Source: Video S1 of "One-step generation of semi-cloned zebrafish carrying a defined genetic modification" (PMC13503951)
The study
The authors work with zebrafish. They make haploid embryos by fertilizing with UV-inactivated eggs or sperm, take cells from these embryos at the blastula stage, and inject single cells into oocytes, to ask whether a haploid blastula cell can be used in place of a sperm.

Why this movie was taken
It documents the injection method, which they call intracytoplasmic haploid blastula cell injection. This version uses the conventional pneumatic operation system, adapted from nuclear transfer in zebrafish and medaka; a separate movie shows a piezo-driven system. The view is a single panel of transmitted light with no fluorescent marker. The materials named by the paper are an oocyte as recipient, loose haploid blastula cells as donors, and an injection pipette. The donor type (paternal or maternal haploid), strain, frame interval, playback speed and scale are not stated, and no clock or scale bar is seen in the first and last frames.

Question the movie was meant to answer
How is a donor cell handled and delivered into the oocyte with the pneumatic system, and what happens to the cell and the oocyte during the procedure?

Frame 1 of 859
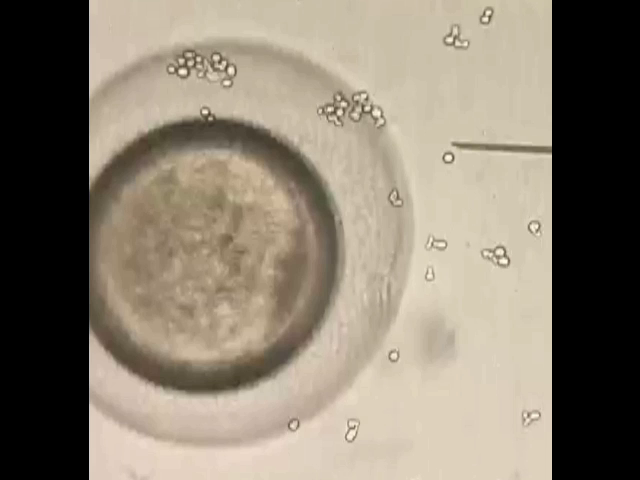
The system is a zebrafish egg set up to receive a haploid embryonic cell in place of a sperm. Normally the egg waits at metaphase of meiosis II until a sperm enters through the micropyle, a single channel in the chorion. Activation then completes meiosis, drives cortical granule release that lifts the chorion, and sends ooplasm to the animal pole to form the blastodisc. The sperm adds a haploid genome and centrioles. A haploid blastula cell also carries one chromosome set, but in somatic-type chromatin and at an unknown cell-cycle stage, so the study asks whether the egg can use it. This movie probes only handling and delivery.

No injection has begun. The egg's yolk-rich, granular interior lies within a pale, wide outer envelope, probably the chorion. If so, the broad gap suggests the chorion has already lifted and the egg is activated, though nothing here tests its meiotic stage. A smoother crescent on the pipette side may be ooplasm, but refraction at the curved edge could mimic it. The donor cells are loose, as singles, small groups and two larger clusters; many are round and sharply bordered, consistent with intact membranes. The pipette tip sits beside one single round cell, outside the egg.

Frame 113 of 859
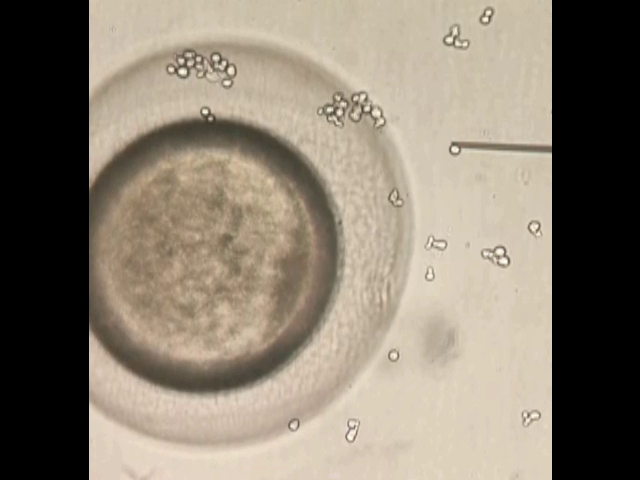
The chosen donor cell has been captured at the pipette mouth but not yet swallowed. It stays put for about the first half of the interval, then creeps toward the tip and makes its largest move at the end, while its neighbours hold still. That selective, accelerating approach fits gentle suction, whose flow strengthens steeply close to the opening; a cell crawling by itself is unlikely, though small pipette movements could contribute. Its readiness to move suggests it adheres weakly to the dish and has no attached neighbour to drag along.

The cell remains round and sharply outlined, so its membrane and tensed cortex have probably withstood capture. It looks wider than the pipette shaft, so entry should require it to deform. In fish nuclear transfer, that squeeze can rupture the plasma membrane and free the nucleus, but nothing here shows this yet.

The egg shows no response, as expected before contact: its envelope gap and smoother crescent are unchanged.

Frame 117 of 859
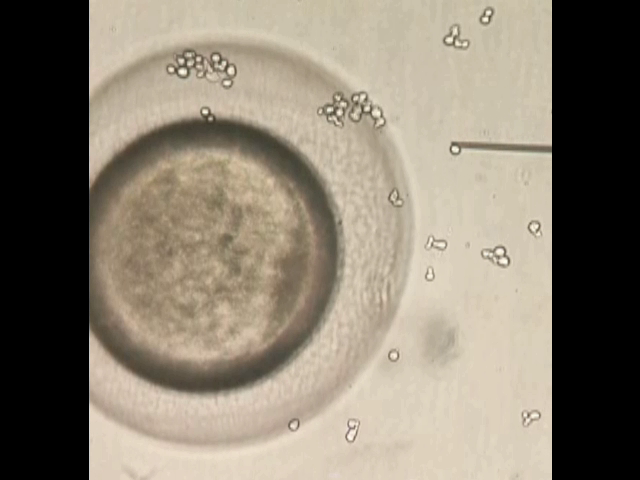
The donor cell stays at the pipette mouth without entering, and nothing else in the system visibly changes over these few frames. It remains round against the tip, and no tongue of cytoplasm can be made out inside the shaft. Its earlier approach has therefore paused, or slowed too much to see in so short a time.

In micropipette aspiration of other cells, a cell is drawn in only when suction exceeds a threshold set by its cortical tension and the width of the opening. This cell may be sitting below that threshold; mere contact with the tip, without a seal, would look the same. Its intact outline gives no sign of lysis. The egg and the other donor cells are also unchanged.

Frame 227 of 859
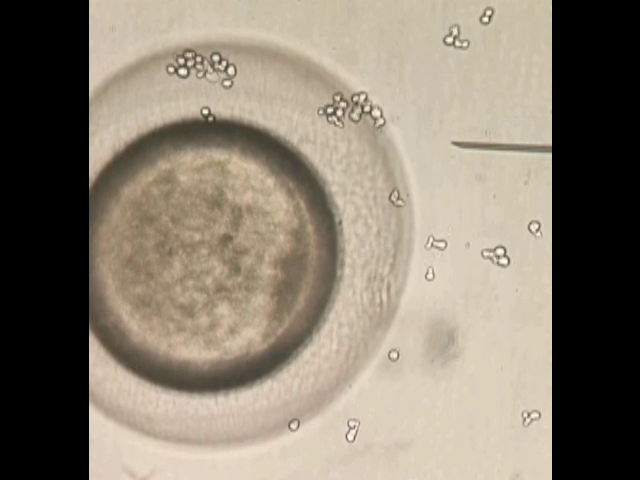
The donor cell has very probably been swallowed by the pipette. Soon after the interval begins, its exposed part shrinks steadily to a small bead at the mouth, then disappears about a third of the way through, leaving a bare bevelled tip. Shrinkage at the opening, with no debris or drifting cell, argues for aspiration over escape or bursting outside. It also makes the earlier idea of mere contact without a seal less likely.

In aspiration of other cells, a tongue longer than the pipette radius can leave the cortex unable to balance the suction, so the rest rushes in. Here entry is gradual and lasts much longer than the pause before it, with no sudden final rush, so a viscous cell flowing in under gentle suction fits better than runaway entry. Because the cell was wider than the shaft, it probably became elongated inside, unfolding spare membrane or tearing. The dark shaft hides it, so neither membrane integrity nor the state of the nucleus can be judged.

For the rest of the interval the pipette holds still. The neighbouring cells stay in place, so suction remained local, and the egg, still untouched, shows no response.

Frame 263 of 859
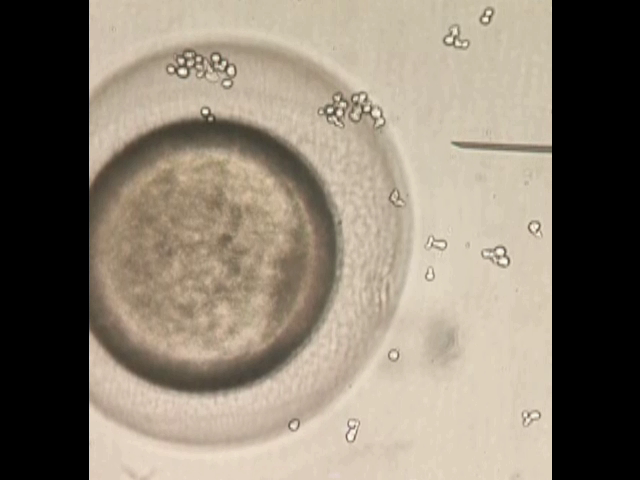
The loaded donor cell most likely stays inside the pipette, and neither it nor the egg visibly changes. No cell, cytoplasm or debris emerges from the bare tip, which does not move. This fits a pressure close to balance, with too little outflow to expel the cell. The dark shaft still hides whether its membrane and nucleus are intact.

The egg's envelope gap, granular interior and smoother crescent also hold steady. In activated zebrafish eggs, ooplasm gathers at the animal pole over many minutes, so this short stretch cannot show whether that process is under way or stalled.

The donors left outside keep their shapes, including the pear-shaped and paired ones. Dissociated fish blastula cells often push out blebs that rotate or retract over seconds to minutes. The stillness here may mean that little time has passed or that these cells are quiet, and does not itself indicate poor health.

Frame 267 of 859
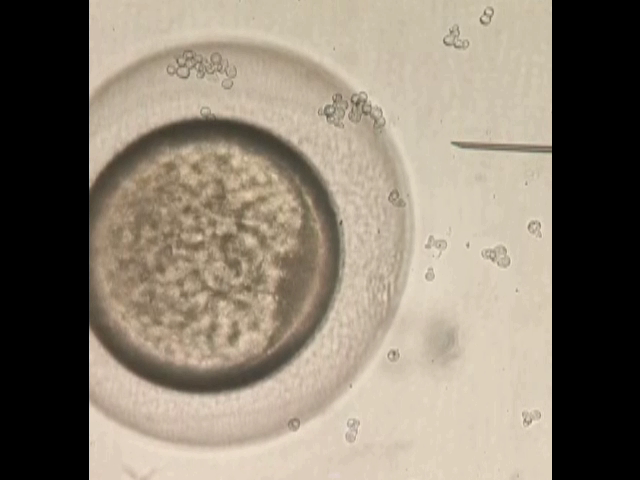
The egg's internal layout becomes easier to read, but neither the egg nor the donor cells appear to have changed. The focal plane shifts, so the coarser texture is not a sudden yolk rearrangement.

The egg's interior now resolves into yolk-rich granular material threaded by darker strands, probably cytoplasm between yolk masses. On the pipette side lies a smooth, yolk-poor pocket with a ragged inner border. That border strengthens the reading of the crescent as ooplasm and makes a purely refractive edge less likely. In activated zebrafish eggs, cytoplasm streams between yolk globules into the blastodisc; the pocket could be an early stage of this, but no flow is visible. It is a plausible delivery site.

The loose donor cells keep their places and outlines while losing their bright rims. Those rims were therefore partly a focus effect, weakening my earlier use of them as evidence for intact membranes. The loaded pipette stays still.

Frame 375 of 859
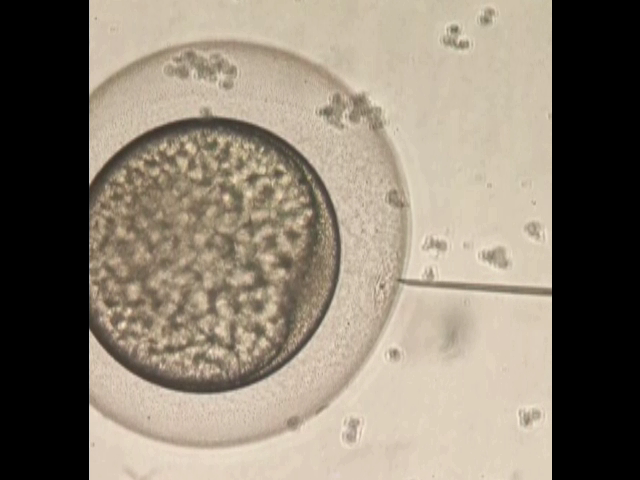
The loaded donor cell has probably been carried to the egg's outer barrier, the chorion, but not delivered. The pipette waits while focus settles on the egg's mid-plane, then moves quickly to the envelope and stays there. Its tip sits at or just inside the outline, where any dimple is too slight to call, and it has not crossed the wide gap to the egg surface. In activated zebrafish eggs the chorion hardens as its proteins cross-link, so it may resist entry here.

Refocusing brings out a small dark spot set in wrinkled chorion, close to the contact point and facing the yolk-poor side of the egg. It could be the micropyle, which zebrafish nuclear transfer protocols turn to face the needle [PMC11684642], or a simple crease.

The sharper plane shows a finely granular, yolk-free crescent between the egg surface and the globular yolk. This strengthens its reading as ooplasm at the forming blastodisc. After refocusing, the crescent does not visibly thicken and the yolk does not stream.

The donor cells blur together, including those overlapping the envelope, so they probably lie on the dish below mid-egg level, outside the chorion.

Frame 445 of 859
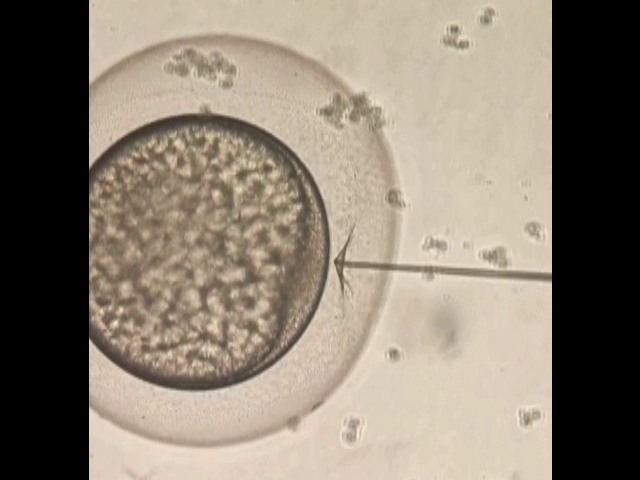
The chorion is being driven inward ahead of the loaded pipette for the second time, so the donor cell is close to the egg but still undelivered. After its first contact the pipette backs out, returns, and dents the chorion most of the way across the gap. It then withdraws, and the chorion's rim, its wrinkles and the egg all return to their starting places. That full recovery shows an elastic shell and makes a puncture in the first attempt unlikely. The second push follows, again stopping just short of the egg surface. Sharp folds fan out from the tip each time, as expected when a tough, thin shell is tented at one point. The chorion's rim stays smooth, so the indented patch probably lies above or below the focal plane.

Both pushes begin beside the dark spot in the wrinkled chorion, not on it. If that spot is the micropyle, the pipette is missing it and must make its own hole.

Egg and chorion shift together, away from each thrust, but the egg's margin is not dented and its ooplasmic crescent is unchanged, so the force probably reaches it through perivitelline fluid and the chorion. No donor material emerges.

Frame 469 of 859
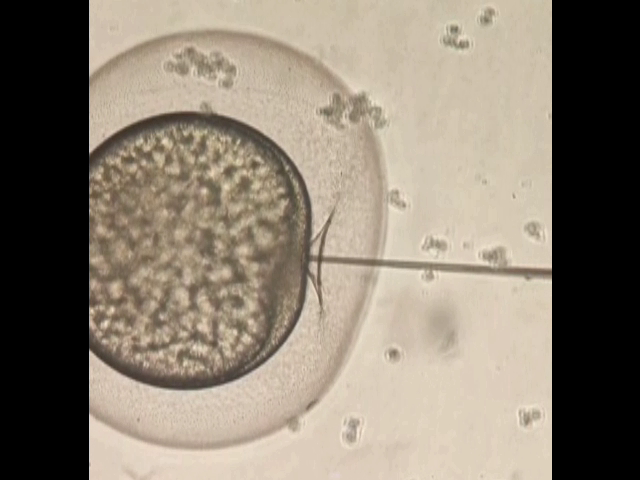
The egg is now bearing the force of the pipette and yielding without visibly breaking, so the donor cell is still probably undelivered. After a short lag the tip closes the last gap quickly, then holds almost still for about half the interval before starting to advance again at its end. The egg's rounded margin flattens broadly around the contact, and the yolk-poor pocket behind it is pushed inward. Squeezing explains that better than ooplasm streaming, because it appears with contact and on that side. During the hold the flattened face neither rebounds nor sinks further, as expected for a tensed cortex balancing a steady load, with folded chorion spreading the force.

The chorion's folds lengthen and still converge on the tip, and its pipette-side rim flattens while the envelope widens slightly across the push. A taut shell enclosing fluid would deform this way, and no recoil marks a puncture. A small hole hidden at the tip remains possible.

As the rim retreats, a loose donor cell that overlapped it stays put, confirming that this cell lies outside the chorion.

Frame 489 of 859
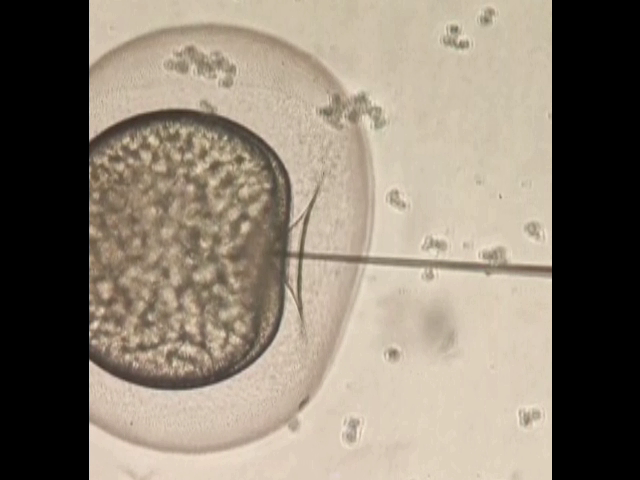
The egg and its chorion keep taking up the pipette's force without visibly failing, so the donor cell is probably still inside the shaft. The push is slow and nearly continuous. The egg's contact side moves inward and becomes an almost straight face, while yolk near it shifts inward more than yolk farther away. That fits compression of a deformable egg more than bodily displacement, although the egg's far side is out of view.

The chorion's folds spread outward as more of the shell is drawn toward the tip. Its near rim retreats less than the egg face, while the envelope broadens across the push, consistent with trapped fluid being redistributed rather than leaking. No recoil or spilled yolk marks a rupture.

Late in the interval, a short dark blur continues the pipette's line into the yolk-poor pocket. It could be a narrow cortical dimple or early entry, but the tip overlying the curved egg would look similar. No donor material appears there.

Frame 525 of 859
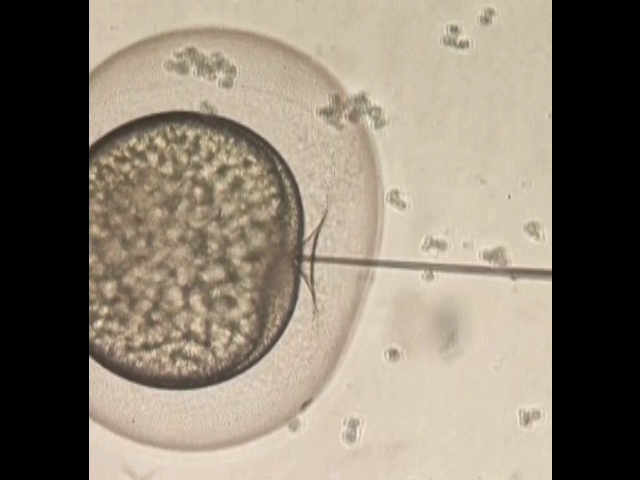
The egg springs back as the pipette eases off, showing that much of its deformation was elastic and recoverable. It first stays flattened under a nearly steady load. Then, in one quick step, the pipette draws back partway, the straight face rounds outward, and the yolk-poor pocket broadens into a crescent again. The tensed cortex and compressed interior probably drive this rebound. No yolk or cytoplasm leaks out, so there is no sign of a large tear.

The chorion relaxes too: its near rim moves outward, its widening partly reverses and its folds shorten. They still converge on the tip, and the shaft itself retreats, which fits unloading better than recoil from a sudden puncture.

During the hold, the dark extension into the pocket persists; it disappears with withdrawal. The tip therefore probably reached past the visible margin, in a dimple, inside the egg or merely overlapping it. No donor cell becomes visible in the ooplasm, so delivery during the hold is possible but unproven.

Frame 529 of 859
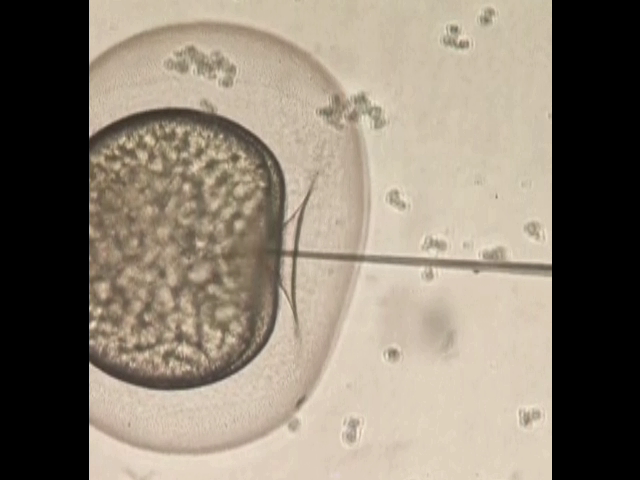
The egg is being loaded again by a second, much quicker thrust, and it yields much as before: its rounded side is pressed into an almost straight face within a few frames, and the ooplasmic pocket behind the contact is squeezed thin. Nearby yolk moves inward while the egg and envelope bulge slightly across the push, as expected for a deformable, nearly incompressible body. That it flattens again without leaking suggests the first push left no large tear.

The chorion still carries part of the force: its folds lengthen in step with the advance and its near rim retreats. It has therefore not slipped freely off the tip, although a small hole gripping the shaft would look similar. Viscous cytoplasm and yolk resist fast loading more than slow loading, so a jab like this probably aims to pierce before the surface can give way.

The dark extension into the pocket returns with the load, which fits a dimple or entry. No donor cell emerges, so delivery remains unproven.

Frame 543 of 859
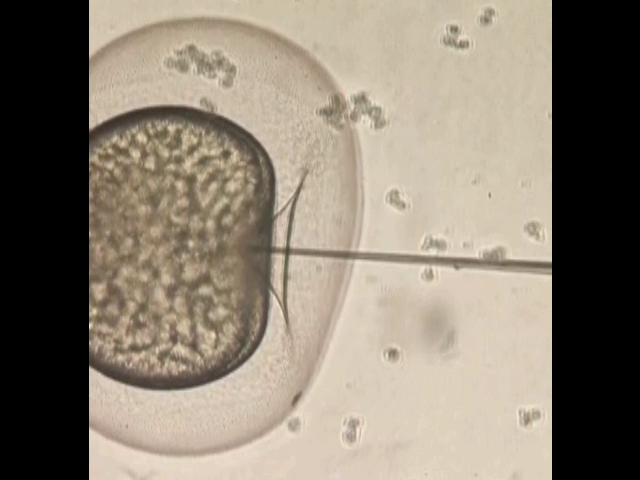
The fast thrust gives way to a slower, sustained push, and the egg keeps yielding without a visible break. Its straightened face creeps inward, and the chorion's near rim follows by slightly less while the envelope broadens a little more across the push. The chorion's folds travel in step with the egg face, so the shell is probably still dragged along with the tip; no recoil indicates that the jab pierced it.

The deformation also becomes more local. The dark line of the pipette advances farther than the egg's margin, and the smooth, yolk-poor material around it sharpens into a wedge that displaces yolk globules inward. A deepening cortical dimple, perhaps lined by chorion, would do this, as would a tip already in the ooplasm. Because the wedge grows gradually, it looks more like displacement than a bolus of injected fluid. No donor cell or leaking yolk is visible, so delivery remains unproven.

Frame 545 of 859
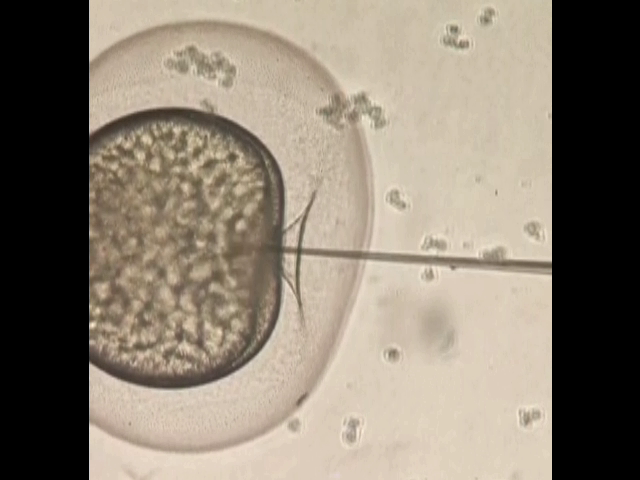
The egg and its chorion have very probably just been pierced. Within about a frame, the egg's straightened face springs outward along the shaft, and the chorion's near rim and folds recoil with it. The shaft does not retreat, and if anything it advances slightly, so this is not the unloading seen after the first push. The dark line of the pipette now runs well beyond the egg's margin, through the ooplasmic pocket and probably into or over the yolk globules.

A failing barrier would release stored elastic tension this abruptly. Because both layers relax together, the movie cannot show whether chorion and plasma membrane broke at the same instant. The earlier wedge was therefore probably mostly a deep dimple; it disappears as the pocket spreads back into a band.

Recoil is incomplete: the face stays flattened and shortened folds still surround the shaft, so the chorion probably grips it. No yolk leaks, suggesting a small wound sealed around the glass. No donor cell emerges, so access looks achieved but delivery does not.

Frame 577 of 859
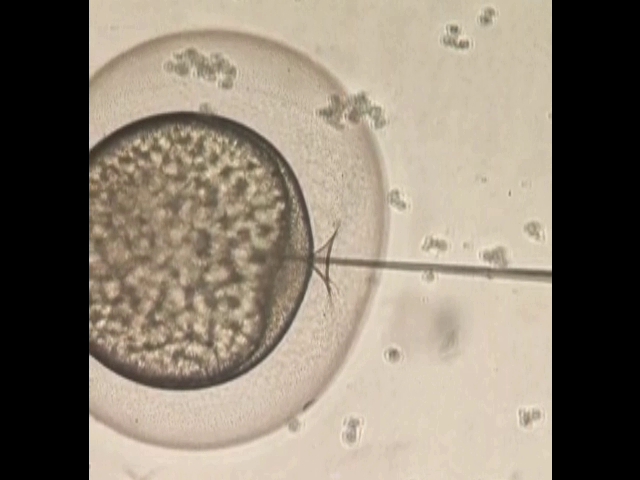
The egg is recovering its shape around a pipette that is being drawn back gradually, probably to place the donor cell in ooplasm instead of yolk. The dark tip retreats from among the yolk globules toward the inner part of the ooplasmic pocket, moving farther than the egg's face, which rounds outward steadily. Because the tip still reaches past an almost unloaded, rounded margin, true entry now looks more likely than a deep dimple, though overlap with the curved egg is not fully excluded.

The pocket reopens from a squeezed band into a broad, finely granular crescent. It does so as the load falls, so elastic recovery and returning ooplasm explain it better than injected fluid or activation streaming.

The chorion relaxes too: its rim moves outward, the envelope narrows across the shaft, and its folds shorten but stay close to the egg, as if gripped by the glass. No yolk leaks. No donor cell can be distinguished in the crescent, so delivery remains unproven.

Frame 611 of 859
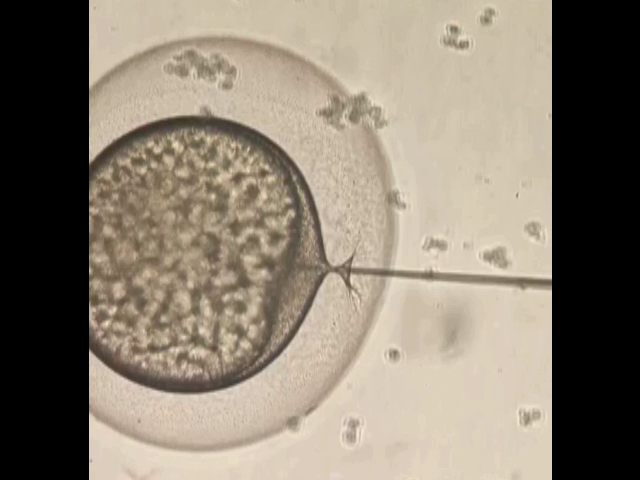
The egg is now being pulled outward by the pipette, the reverse of its earlier compression, so its surface very probably clings to the glass. As the shaft withdraws, the rounded margin first sharpens to a point, then draws into a cone with a narrow neck reaching the chorion's folds; late in the interval the neck nearly stops lengthening. The faint dark line of the tip still runs through the neck into the ooplasmic pocket. Together these make mere overlap with the curved egg unlikely, although egg surface stuck to the indented chorion could contribute to the pull.

Adhesion at the wound, resisted by cortical tension, would make this shape. The ooplasm follows into the cone, while the egg and chorion shift toward the pipette as loose cells on the dish stay put, so the folded chorion is probably also gripped.

No cytoplasm or yolk visibly leaks, suggesting the wound remains sealed around the shaft. No donor cell can be distinguished in the ooplasm, so delivery is still unproven.

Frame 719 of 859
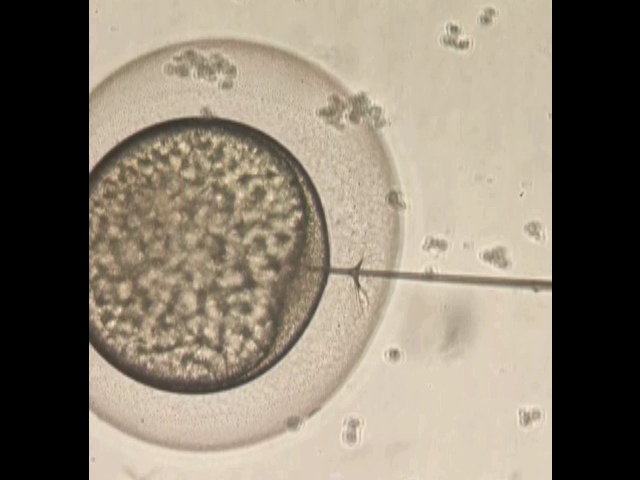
The egg lets the glass slide out through its surface and then rounds up around it. Right at the start the shaft withdraws sharply, by a little more than a donor cell's width, and the gripped chorion folds travel most of the way with it. The egg's apex hardly follows, so the neck opens onto a bare-looking stretch of shaft. The egg surface has therefore probably lost its hold on the glass and the folded chorion, and most of the gap comes from these being pulled away.

For the rest of the interval the shaft is held almost still, and the blunt point relaxes slowly into a smooth, convex margin as the egg's shoulders move outward around it. A tensed cortex restrained by viscous ooplasm would round up like this; active wound contraction could contribute but cannot be distinguished. The chorion stays folded around the shaft.

A short, faint dark line still enters the ooplasmic pocket, so the tip probably remains inside, now shallower. In goldfish nuclear transfer, a small outward movement after entry places the opening just under the membrane, and cells injected there supported development better than deeper ones [PMC2889862]. The same aim is likely here.

No cytoplasm or yolk spills, suggesting the plasma membrane still seals around the tip. No cell or bolus can be distinguished against the granular ooplasm, so delivery remains unproven.

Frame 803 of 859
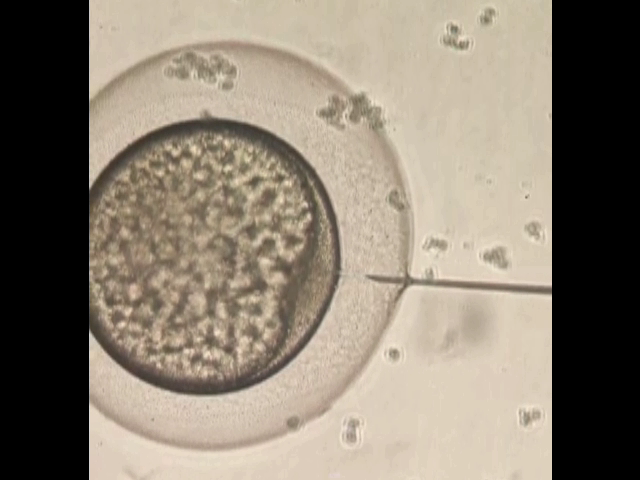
The egg has let the pipette go and appears to have closed behind it. Through the first two-thirds of the interval the tip stays in the ooplasm and nothing visibly changes; this quiet hold could be when the donor cell was expelled, but no bolus appears. Then the shaft withdraws, drawing the egg's margin to a blunt point before the tip comes free in the perivitelline space. The margin rounds up with no spill of yolk. In other eggs, calcium entry drives membrane patching and actomyosin closure of such wounds, and the same may be happening here.

A thin, pale strand spans from egg to tip, probably a membrane tether or drawn-out cytoplasm, which supports true entry.

The chorion's indented patch moves out to the rim, then is tented outward around the shaft while the egg and envelope shift that way. With the tip inside, this confirms that the chorion was crossed and still grips the glass. No donor cell is visible in the gap, so delivery is likelier but still unproven.

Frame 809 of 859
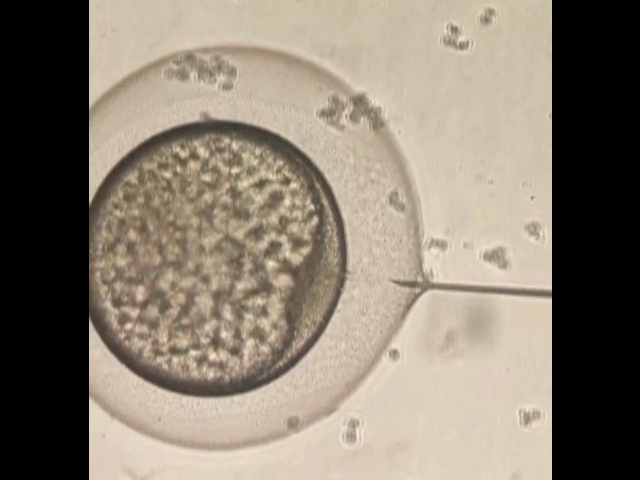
The chorion still grips the pipette and is drawn into an outward cone around it as the tip leaves the perivitelline space, loading this tough shell in the opposite direction from the earlier thrust. The tip withdraws farther than the cone's apex moves, so the shaft is sliding through the hole while friction drags the rim along. The envelope lengthens along the pull and narrows slightly across it, as expected for a stretched shell around trapped fluid.

The egg shifts a little the same way while loose cells on the dish stay put. Its margin stays smoothly rounded, so the pale strand is probably not towing it; contact with the chorion or displaced perivitelline fluid is likelier. The strand grows fainter away from a short stub at the egg surface, suggesting thinning or breakage of a membrane tether or cytoplasmic thread.

No yolk escapes and the ooplasmic crescent holds, consistent with a closed wound. No donor cell appears in the gap, but its delivery into the ooplasm remains unseen.

